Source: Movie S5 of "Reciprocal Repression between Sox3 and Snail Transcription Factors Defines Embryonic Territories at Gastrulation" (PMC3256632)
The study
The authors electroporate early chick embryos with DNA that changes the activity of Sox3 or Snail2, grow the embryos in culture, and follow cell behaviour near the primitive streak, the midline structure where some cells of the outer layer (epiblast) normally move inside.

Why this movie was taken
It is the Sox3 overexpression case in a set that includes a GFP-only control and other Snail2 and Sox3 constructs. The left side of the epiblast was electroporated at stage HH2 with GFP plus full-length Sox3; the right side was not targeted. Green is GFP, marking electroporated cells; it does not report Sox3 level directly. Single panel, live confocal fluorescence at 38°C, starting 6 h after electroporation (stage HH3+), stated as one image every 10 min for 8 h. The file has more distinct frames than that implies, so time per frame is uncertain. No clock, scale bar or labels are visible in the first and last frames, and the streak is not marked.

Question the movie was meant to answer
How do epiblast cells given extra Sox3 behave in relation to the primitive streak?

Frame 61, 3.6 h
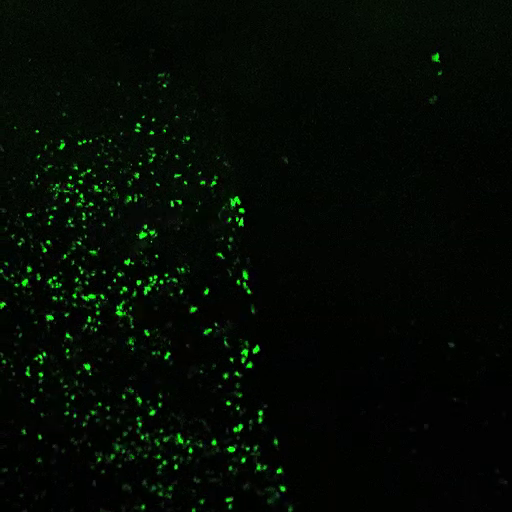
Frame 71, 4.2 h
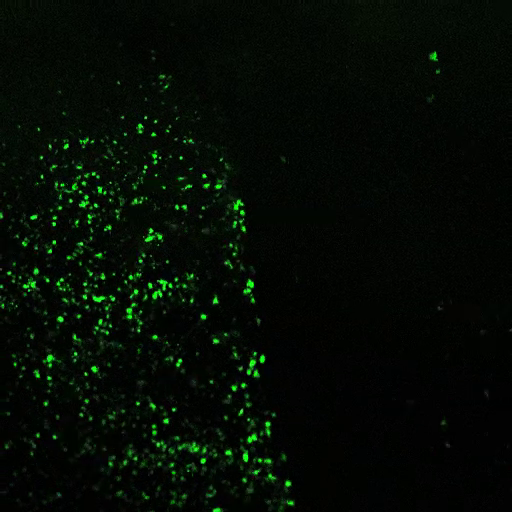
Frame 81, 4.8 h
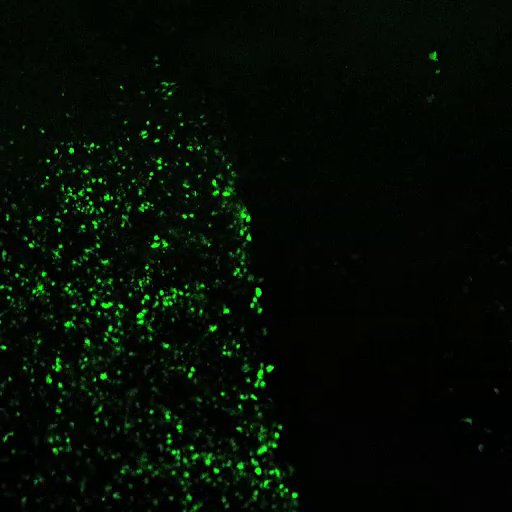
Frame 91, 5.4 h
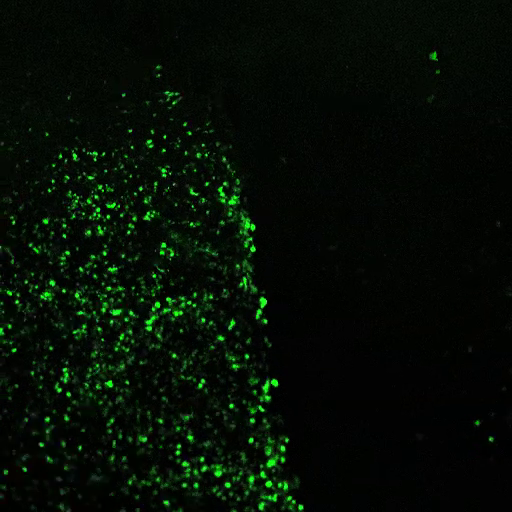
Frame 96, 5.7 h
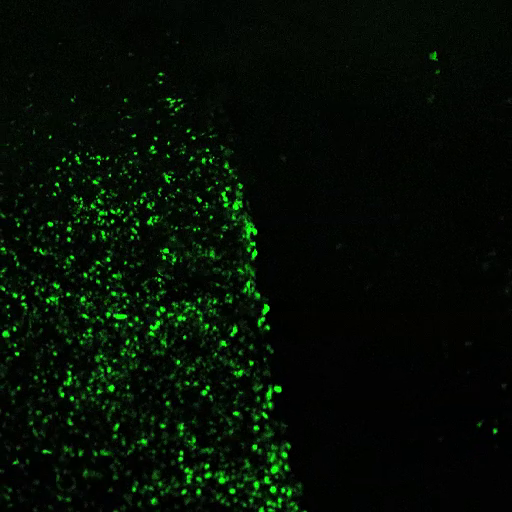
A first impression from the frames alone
A second population of dim, small, soft-edged signals fills the sheet and could be cells at another depth, including ingressed cells beneath it. Seen: until about 3 h the gaps between bright cells are mostly empty. From about 3.4-4.2 h many dim, small or blurred signals appear in those gaps while the bright neighbours stay crisp, and by 6.3 h they form a fine background across the sheet. Inference: late or weak GFP expression in the same layer is the simplest explanation. The difference in sharpness would also fit a deeper layer. Ingressed mesoderm migrates laterally away from the streak, so escaped cells would pass under the labelled sheet on this same side, where they are hard to see. The reading that cells are retained rests mainly on bright cells and on the dark opposite side. Dim apoptotic fragments are a third possibility.

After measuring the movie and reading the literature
Faint cells mostly move with bright ones
The faint green spots that fill the Sox3-treated sheet from about 3.5 hours mostly move in step with their bright neighbours, and those that could be followed grew brighter, so most look like cells of the same sheet whose marker is still building up; depth was never measured, and a few cells underneath are not ruled out.

What cannot be tested comes first: depth. The movie is one plane, and no section of this embryo exists in the files I opened. I can only ask whether the faint signals behave like ingressed cells, which in chick move away from the streak (PMC12578438).

The signals are real. Spots of peak 15-60 rise from 193 at frame 45 to 512 at frame 85, against 0-5 in an empty strip. They are not a separate class: they are present from the start, their intensity is continuous with the bright cells, and stacked dim spots are no wider (2.6-2.8 versus 3.0 px).

Their motion is mostly that of the sheet. With bright cells masked, dim and bright displacements agree within 1 px per axis in 26 of 27 strict windows and 39 of 40 looser ones. Individually, 63% of 6,119 dim detections are re-found where bright flow predicts, against 17-19% by chance, so a large part remains untraced.

A leftward minority was sought. Excess over the flow-mirrored direction was 0.016, 0.035 and -0.008 per spot (+-0.02); 10% synthetic movers would give 0.06-0.11. In the GFP control, where cells do return, the raw leftward excess is 0.08-0.28, against about 0.04 for Sox3 dim spots, with clustering and drift as caveats. A minority below roughly 5-15% could hide.

Where dim spots could be followed for six steps (553 of 2,869 of the faintest) they doubled in brightness; time-reversed tracks from brighter starts fell, but the faintest starts did not (0.96-1.02). Survivorship therefore limits this evidence. Dim spots appear at all distances from the medial edge together.

The paper reports convergence without ingression, with about 10% ingressed (Fig 4). Against my reading, Fig 3U, a section of another Sox3 embryo, shows scattered and often dimmer GFP cells under the bright upper layer, so deeper labelled cells do occur with this construct. That embryo was electroporated at the streak, and the figure does not show how they move.

Conclusion: the dim signals exist; that they are mainly an escaped layer is not supported. Late or weak GFP in the same moving sheet is most likely (about 80%), cells at another depth that move with it remain possible (about 15%), and a lateral-moving majority is unlikely (about 4%). The cause is inferred, not tested. This rests on one Sox3 movie. Sections or the z-stack would settle it.

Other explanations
(a) Most dim signals are ingressed cells moving laterally beneath: about 4%. For: Fig 3U deeper GFP cells in a Sox3 embryo; Fig 4L about 10% ingressed. Against: 26 of 27 strict windows co-move. Leftward excess over the flow-mirrored direction is 0.016+-0.024, 0.035+-0.021, -0.008+-0.022; injecting 10% broad leftward movers gives 0.059, 0.113, 0.073. Two-sigma limits are therefore roughly 5-15% depending on epoch; a smaller minority stays open. Before mirroring, left-fan excess was 0.053, 0.061, 0.093 (+-0.02), above the up fan 0.011, 0.024, 0.045. Bright Sox3 cells show a similar raw excess (0.020, 0.060, 0.100), so it is not special to dim spots.

(b) Cells at another depth that move with the sheet (out-of-focus epiblast, cells entering the focal plane, or carried mesoderm): about 15%. Explains co-motion and brightening; not separable from GFP rise without z. No broadening is weak evidence against.

(c) Apoptotic fragments: about 1%. Tracked examples become bright cells; TUNEL <1% of electroporated cells, not in the filmed embryo.

(d) Codec or display artefact: under 1% for the rise (empty strip), but compression may cause the soft look.

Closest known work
PMC3256632 (source; keyword passages, Figs 3, 4, 6 and supplement text opened): same movie, same convergence; dim cells not treated separately. This is the nearest.

PMC12578438 (opened by keyword): electroporated chick mesoderm imaged in 3D moves anterior-laterally or laterally away from the streak. The dim signals here move medially and posteriorly.

PMC3071786 (opened by keyword): GFP-electroporated epiblast cells scored by layer in sections, the test missing here.

What is left as new: only that faint as well as bright cells in this one movie mostly share the converging flow. No paper on GFP onset was opened; gradual reporter accumulation is established knowledge.

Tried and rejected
- Nearest-neighbour linking with zero predicted motion: r = 0.02/0.17 with bright flow. Spacing is comparable to the step, so partners are often wrong; replaced by masked correlation and nulls.
- Lag-2 correlation: mean difference 1.5 px, r = 0.18/0.41; many peaks on the search border.
- Posterior-left mismatch: the whole area moves slowly.
- Per-frame control analysis gave zero motion because frames repeat; redone.
- Correlation injection test: 8 spots per window took over the main peak in some early windows; in f75-100 they gave mainly a secondary peak, and in f105-130 even 20 did not stand out, where un-injected leftward peaks already reached 0.17-0.27 in several windows. The late limit rests on a check.
- Real positive control: works in the GFP control, but clustering adds to the excess there and frame drift was not removed; in late Snail2 the streak column moves left from about 195 to 149 px, so part of that excess is drift.

